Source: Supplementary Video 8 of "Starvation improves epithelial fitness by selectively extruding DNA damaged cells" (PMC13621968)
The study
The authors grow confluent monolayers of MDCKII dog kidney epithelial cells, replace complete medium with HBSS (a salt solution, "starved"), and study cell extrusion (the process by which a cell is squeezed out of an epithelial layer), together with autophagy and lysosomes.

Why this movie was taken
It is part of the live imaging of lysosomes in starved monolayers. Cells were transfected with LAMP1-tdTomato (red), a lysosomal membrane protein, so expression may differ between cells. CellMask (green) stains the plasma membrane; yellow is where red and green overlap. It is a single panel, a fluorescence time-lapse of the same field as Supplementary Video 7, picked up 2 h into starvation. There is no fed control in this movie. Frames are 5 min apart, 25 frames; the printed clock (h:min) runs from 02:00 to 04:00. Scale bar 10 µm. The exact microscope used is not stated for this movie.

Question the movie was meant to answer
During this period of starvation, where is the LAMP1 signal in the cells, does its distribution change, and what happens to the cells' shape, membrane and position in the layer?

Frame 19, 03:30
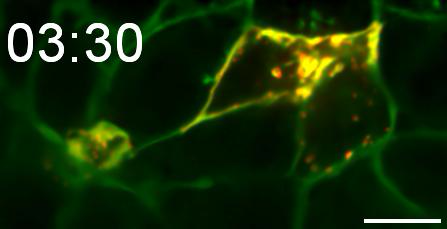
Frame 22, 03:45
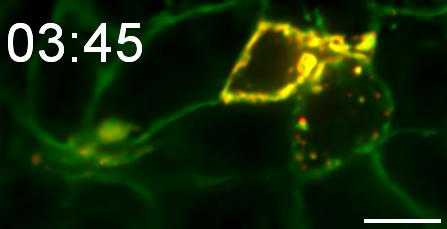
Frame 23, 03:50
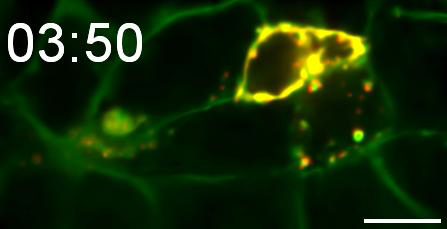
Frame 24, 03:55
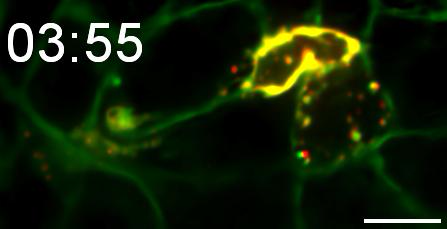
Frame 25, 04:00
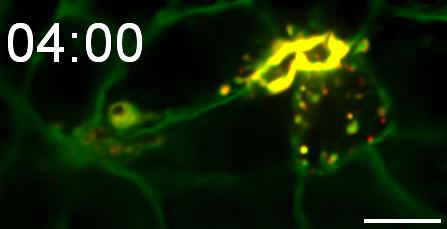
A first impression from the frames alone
Contraction passes from one cell to its tip-to-tip partner. Seen: the far cell shortens toward a tip that stays fixed beside the central cell's tip. The central cell barely shortens until the far cell collapses between 03:25 and 03:30. In that same interval its own tip lets go, and it then retracts continuously until 04:00. A CellMask border remains between them with almost no LAMP1. Inference: the two long tips may have formed a load-bearing link (sister cells or a shared junction), so losing one anchor could start the second cell's contraction. A death signal or a shared expression burden could give the same order. This is one pair, so the timing is clear and the cause is not.

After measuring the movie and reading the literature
One starved cell leaves; its neighbour soon follows
In one pair of dog-kidney cells lying end to end in a starved layer, the second cell's tip pulls back for good within about ten minutes of the first cell's collapse, but the tip had also pulled back earlier, and in another movie 0 of 2 comparable neighbours followed, so it is not shown that the first cell's loss makes the second one leave.

Untested first: no cut, force, calcium, caspase or lineage data exist for this pair, and the one clustering test that could be run, in Video 1, was too noisy to count. The cause is therefore undetermined.

Two LAMP1-labelled cells lie end to end in a starved MDCK layer between unlabelled neighbours. The first reader proposed that the far cell's collapse passes contraction to the central cell through their tips.

The late timing is real in this 1 pair. The stage is stable. The far cell shrinks from its far side while its tip stays near x~155, reaches 51 µm² at 03:25 and has collapsed by 03:30. The central tip, on a plateau for an hour, then retracts about 2 µm per 5 min; a two-knot fit places the onset at 03:25-03:28, though the first value outside the plateau range is at 03:35. Which tip moves first is not resolved.

Three parts of the description do not hold. First, the central tip had already retreated 2.9-5.7 µm between 02:00 and 02:25, more slowly than later, with no clear fall in the far cell's area. Second, the tips did not first part at 03:25: a LAMP1-poor stretch appears from about 02:20-02:25, varying from near contact (03:05-03:10) to over 3 µm (02:55), and Video 7 shows them parted at times from 01:14 to 01:30. Third, the central cell's body keeps its area for a further 10-20 min. What coincides with the collapse is loss of a tail, not contraction of the cell.

Against my reading: the coincidence is close, the late retraction is faster than the early one, the tips were nearly touching 15-20 min before the collapse, and CellMask stays continuous between the cells, so force could still pass along the junction.

Video 9 gives two imperfect comparisons, with another reporter and 10-min sampling. One transfected cell with a labelled neighbour in line, and one in broad contact with a labelled neighbour, collapse by 01:50; 0 of 2 neighbours had followed by 03:50.

I favour two separately committed cells leaving during one starvation wave (60%). A mechanical effect on the time of tail release remains open (about 15%).

The paper says these cells extrude but reports no order, interval or neighbour clustering in the text and legends read; no figure images were available. Successive elimination of adjacent epithelial cells is known in flies, under ERK/EGFR control. What is new is one coincidence in starved MDCK cells. Comparing touching pairs with randomised pairs at under 1 min sampling, or cutting the seam, would decide.

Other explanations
1) Mechanical hand-over, about 20%: weaker form ~15% (the collapse sets when an already committed cell's tail goes), strong form ~5% (losing the anchor starts extrusion). For: coincidence within a frame, near contact at 03:05-03:10, continuous green seam, late retraction faster than early. Against: earlier tip retreat without collapse, tips parted before, body contraction 10-20 min later, 0 of 2 in Video 9.
2) Sister cells or shared transfection/light burden giving similar timing, about 10%. No division is seen, so not testable. Correlated sister fates under drug are known (PMC6299096, summary only).
3) Diffusible or junctional signal from the dying cell, about 7%. The paper needs S1P2 signalling and suggests lysosomes signal to neighbours, but to expel the damaged cell, not to extrude themselves. 0 of 2 in Video 9 speaks weakly against. The lower-right LAMP1 cell stays to 04:00, but it borders the central cell, whose collapse is just ending, so it is not a fair test.
4) Imaging artefact, about 3%. Drift and repeats excluded; focus change is possible for the dim far remnant after 03:30.

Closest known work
Nearest opened: PMC11472926 (passages). Drosophila larval epidermis; neighbours die together or within about 30 min when ERK protection is lost, tested against simulated random elimination. Same: adjacent cells eliminated in quick succession. Differs: fly, apoptotic, many clusters, ERK mechanism, no tip link.
PMC10108703 (opened, passages): in EGFR-mutant fly embryos sporadic extrusion starts a cascade of extrusions. Same: one extrusion followed by neighbours'. Differs: mutant embryo, massive, with tissue detachment.
What is left as new: one pair in starved MDCK cells in which a tail lets go at the time its end-on neighbour collapses; no cause shown.
Not opened (search summaries only): PMC8789724 (review of mechanical signals from apoptotic cells); PMC7810754 (neighbours' lamellipodia and actin cables close the site); PMC6299096 (correlated sister fates).
PMC13621968 (opened): source paper.

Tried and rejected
Fixed-band kymographs missed the moving seam and tail; replaced by a least-cost membrane path, connected-component tips and magnified views. Threshold 15 often merges background; used only where clean. First extrusion detector in Video 1 marked junctions. A ring template gave 119 candidates with space-time clustering p 0.90-0.94 at 60 px, 0.16-0.39 at 90 px and 0.09-0.16 at 120 px; it still marks junctions and floating cells and has no positive control, so it counts neither way. On checking, two of my own earlier statements were withdrawn: that the early retreat had a similar pace to the late one (it was slower), and that the tips stayed apart for a full hour (the gap varies down to near contact). Fed Video 2 and Videos 3-6 were not opened; by caption, 3-6 show single-cell or puncta tracking and 2 is an unlabelled fed overview.

